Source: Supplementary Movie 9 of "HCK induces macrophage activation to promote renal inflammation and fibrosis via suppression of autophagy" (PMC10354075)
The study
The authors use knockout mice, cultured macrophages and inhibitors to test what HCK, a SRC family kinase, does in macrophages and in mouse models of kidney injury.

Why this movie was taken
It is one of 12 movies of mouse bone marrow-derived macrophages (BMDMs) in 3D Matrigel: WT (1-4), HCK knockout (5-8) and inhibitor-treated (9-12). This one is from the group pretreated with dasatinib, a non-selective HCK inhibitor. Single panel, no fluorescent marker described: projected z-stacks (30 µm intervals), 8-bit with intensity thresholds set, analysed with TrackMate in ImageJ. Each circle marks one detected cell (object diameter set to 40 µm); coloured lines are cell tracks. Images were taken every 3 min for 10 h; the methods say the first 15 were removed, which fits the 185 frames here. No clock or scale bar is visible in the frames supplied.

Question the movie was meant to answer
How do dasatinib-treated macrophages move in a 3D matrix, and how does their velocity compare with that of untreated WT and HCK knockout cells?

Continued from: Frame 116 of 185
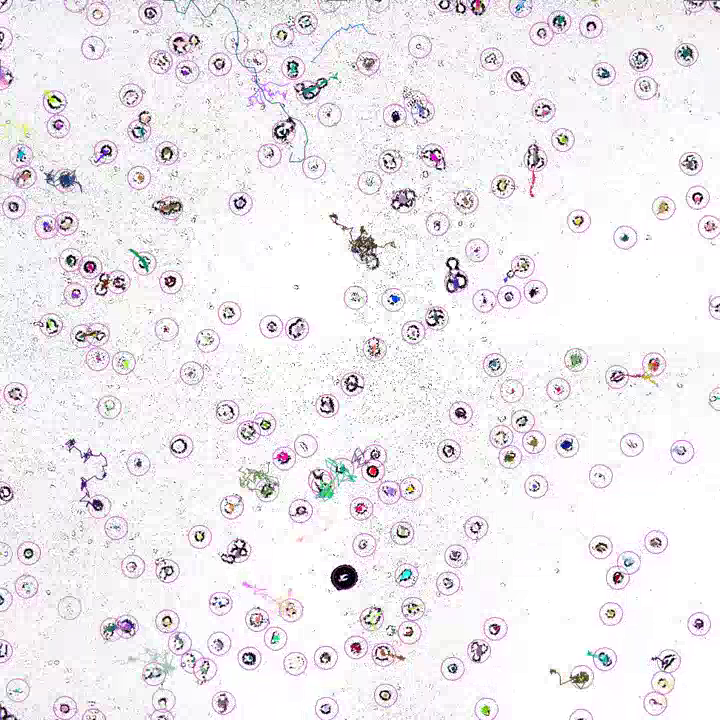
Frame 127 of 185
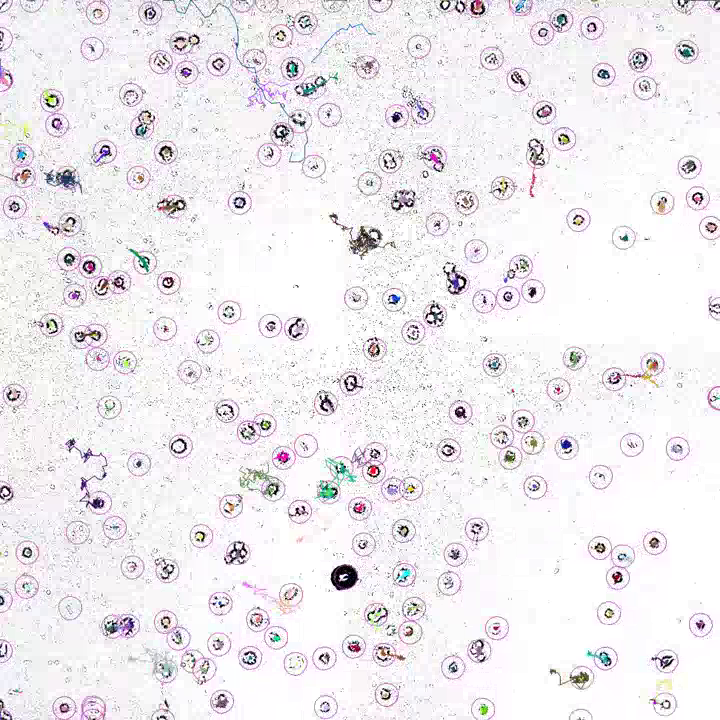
Persistent migration continues in one dasatinib-treated macrophage even after it changes direction. The body that had reached the stationary macrophage in the upper left-centre slides across it and comes out on the far side within about 6 minutes. It moves away, then turns and climbs the long curved track. It covers roughly two and a half 40 µm circle diameters in about 27 minutes, or near 4 µm/min, while neighbours hold still, so this long track records real migration. Passing over or under another cell at a different depth would look the same in projection. The macrophage stays fairly compact, which would suit low-adhesion amoeboid movement; in other work that mode does not depend on HCK, whereas mesenchymal migration does (PMC4594015). An easy path through the gel or incomplete inhibition could also explain it.

The large macrophage in the dense tangle goes back about one diameter toward the upper side, mostly in the last 6 minutes, so its earlier crossing is largely cancelled. The trefoil's extended lobe reshapes but stays out. The left-hand shuttler and most rounded macrophages make no run.

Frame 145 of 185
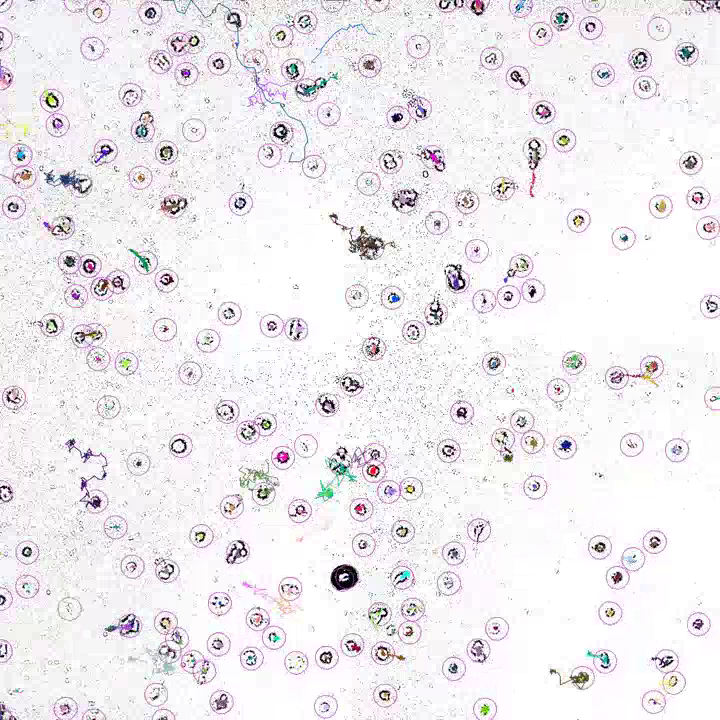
Persistent migration and local re-exploration coexist among these dasatinib-treated macrophages. The macrophage on the long curved track appears to keep going, reaching the upper edge of the field about five 40 µm circle diameters away in a straight line. That is again near 4 µm/min over 54 minutes, so its polarity lasts much longer than that of its neighbours, whether through incomplete inhibition, low-adhesion movement or an easy route.

In the lower-centre group, another macrophage crosses its tangle by about one and a half diameters, elongating and broadening on the way and becoming more compact at the upper side. This links shape change to real advance, as expected of protrusion followed by contraction, but still within covered ground.

Right of centre, the trefoil's extended lobe draws in late, showing that its extension was reversible. Two lower-left bodies come together again, favouring contacting cells over division. The left-hand shuttler, stepwise-track macrophage and most rounded cells make no clear run.

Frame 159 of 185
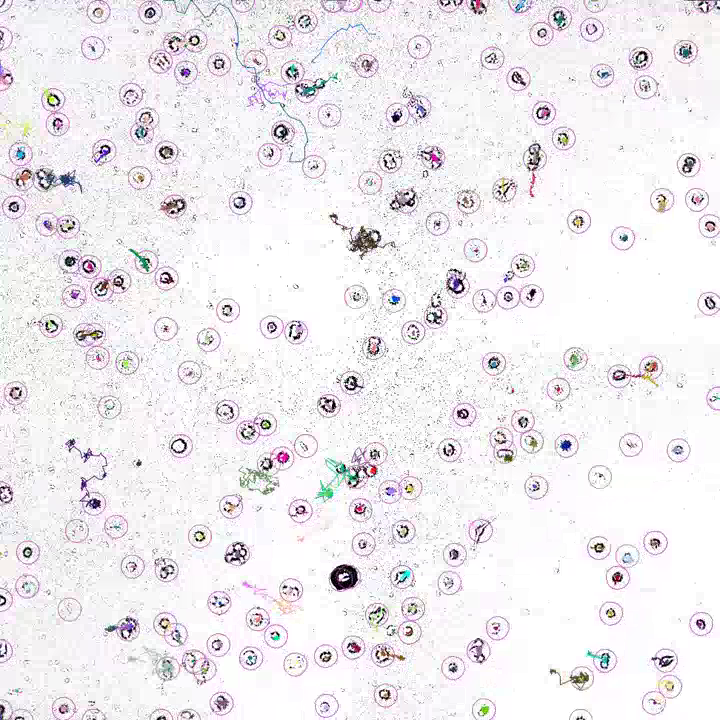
Dasatinib-treated macrophages still turn force into displacement over these 42 minutes, and several end against neighbours. The persistent migrator turns along the upper edge of the field, covers about 100 µm more in 27 minutes, still near 4 µm/min, and then passes out of view. Its polarity has survived several turns.

In the lower-centre group, the macrophage that had crossed upward turns back and sideways by about one 40 µm circle diameter, mainly in the first half. Late in the interval a lobe of it meets a rounded macrophage that has stayed in place throughout. Contact is clear in projection, but whether the lobe seeks that cell or meets it by chance is not.

In the upper left, one macrophage crosses its tangled track by about one and a half diameters, ending against a neighbour that has hardly moved. Left of the lower-centre group, another climbs across its tangle by about one diameter, to beside a stationary cell. Neither move is gel drift, and ending near neighbours does not show attraction; the traversed matrix may simply be the easier route. The left-hand shuttler, stepwise-track macrophage and most rounded cells make no run.

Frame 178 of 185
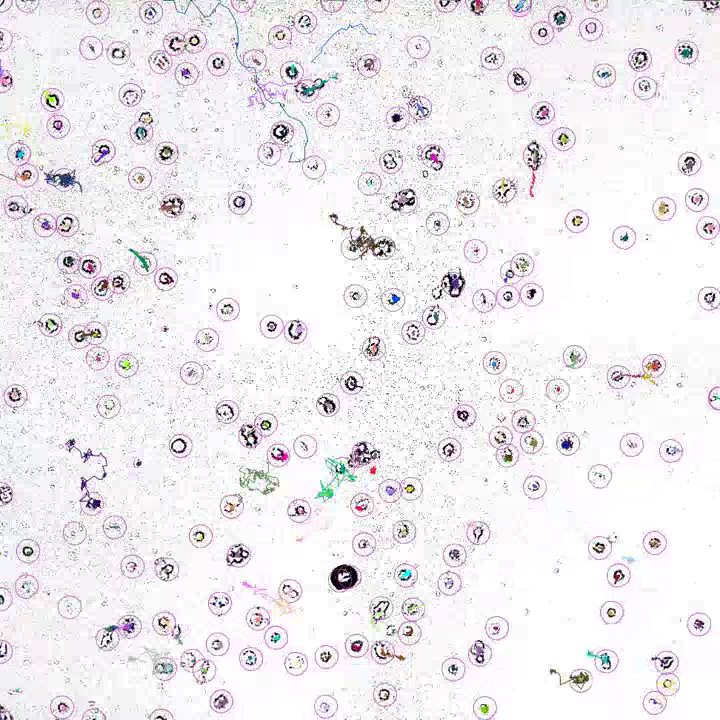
A roaming dasatinib-treated macrophage makes lasting contact with a stationary one and appears to pull it from its site. In the lower-centre group, the lobed mobile cell stretches to the rounded neighbour it had just met, and a chain of lobes joins them for about half an hour. The neighbour, fixed in place until now, then leaves its spot within about 6 minutes as the lobes gather into one compact, multi-lobed body. Its old site stays empty for the rest of the interval. Adhesion followed by contraction could drag it; engulfment, as macrophages do to dying cells, is another possibility, and the neighbour could have moved itself. Projection cannot show whether it lies inside, and fusion cannot be judged.

To the left, the macrophage on the tangled track leaves its stationary neighbour's side. It moves about one 40 µm circle diameter, largely by mid-interval, reaches another macrophage and stays against it.

In the upper left, the macrophage that had crossed its tangle comes partway back. In the dense tangle above the field centre, the large cell shifts to one side late on, and the small stationary cell it had overlain is detected again, so two cells lie there. The left-hand shuttler, stepwise-track macrophage and most rounded cells stay confined.

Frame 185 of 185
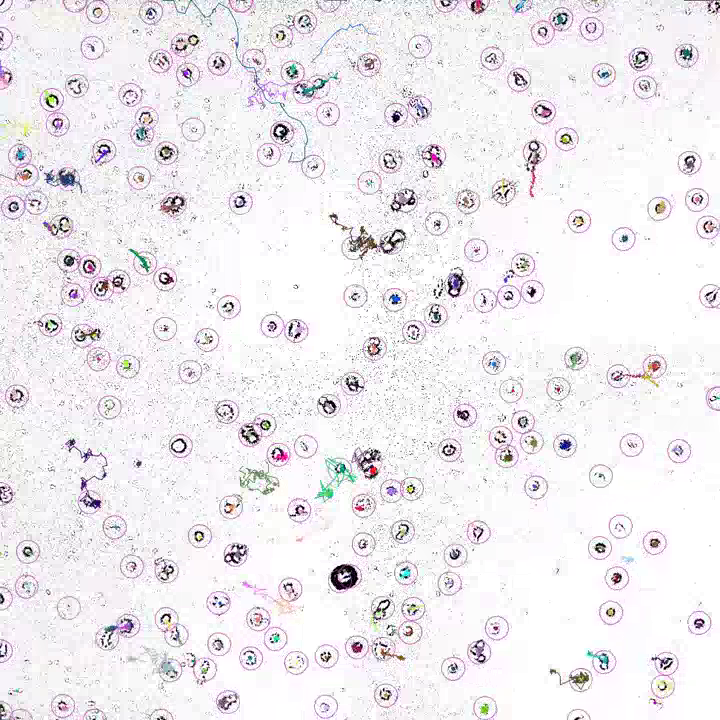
Dasatinib-treated macrophages finish the recording still contractile, with most of them confined. Above the field centre, the large cell moves about 20 µm out of the dense tangle within 9 minutes, stretches into an oblique dumbbell and pivots, while the small cell it uncovered keeps its place.

The lower-centre cluster is mobile as a unit. It swings away and then comes back by roughly 30 µm in the last 9 minutes, so that one lobe again covers the site its stationary member had left. The lobes keep changing places, which suits cells held together by contact or one cell carrying another; projection cannot separate these from engulfment. The left-hand shuttler, stepwise-track macrophage and most rounded cells make no run.

Across the movie, a small set of cells does the travelling, some in reversing bursts and some persistently at 3 to 5 µm/min, while the majority stays put. Weak traction, lapsing polarity and gel confinement could each hold that majority. Whether dasatinib lowers velocity needs speed measurements from the WT and knockout recordings.

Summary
To travel through Matrigel, a macrophage must protrude, gain traction and pass or open the matrix; SRC family kinases, including HCK, help link adhesion to actin. Under dasatinib, most cells in this movie stayed within about one cell diameter of their starting site for 9.2 h, many of them still stretching and rounding. A minority travelled. One compact macrophage ran about 250 µm in the first 75 minutes. Another crossed the top of the field from about 4 to 7.8 h at roughly 3 to 5 µm/min, apparently passing through a cluster and across a stationary cell before leaving the view. Others were slower or reversed. The stepwise-track cell gained nearly three 40 µm circle diameters by 5.3 h, and the large upper-centre dumbbell moved into the dense tangle and ended over two diameters from its start. One left-hand macrophage shuttled along a short path until about 5 h, then stayed still. After 8 h, a roaming lower-centre cell gathered a long-stationary neighbour into a mobile cluster. Weak traction, lapsing polarity or gel confinement could each explain why most cells stayed put.

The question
This movie partly answers it. It shows how these macrophages move: most are confined (frames 1, 76 and 185), some burst and reverse (14–44, 106–159), and a few migrate persistently (1–23, 80–156). It gives no velocity readout, and dasatinib hits many kinases besides HCK. Confinement is not special to the drug. At the end, 84% of starting positions here and 97% in a second dasatinib recording still had a detected cell within 20 µm, against 80% and 94% in two WT and 90% and 85% in two knockout recordings. Thresholds and cell densities differ, some of the cells may be inert, and about 18% would match by chance here, so this is only a rough comparison. A real test needs per-cell velocity and persistence across all 12 recordings.

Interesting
First, compact macrophages kept direction for an hour or more despite the drug (frames 1–23 and 80–156). The movement is well supported; identity through the cluster contact is only probable. Amoeboid migration, which in other work does not need HCK (PMC4594015), is a guess, and incomplete inhibition or an easy route could also explain it. Live F-actin and vinculin imaging, with ROCK or protease inhibitors, would test this.

Second, the left-hand macrophage reversed at the same two ends (frames 14–44 and 77–101). I am confident of the shuttling, but not of a channel. Fluorescent matrix and beads would reveal tunnels or softening, and a polarity reporter would show whether front and rear switch.

Third, a lower-centre macrophage fixed in place for about 8 h left its site within minutes after a roaming cell joined it (frames 158–185). The displacement is clear; dragging, engulfment and the neighbour's own movement are not distinguished. Unprojected stacks, two-colour cell mixtures and a death marker such as annexin V would tell them apart.

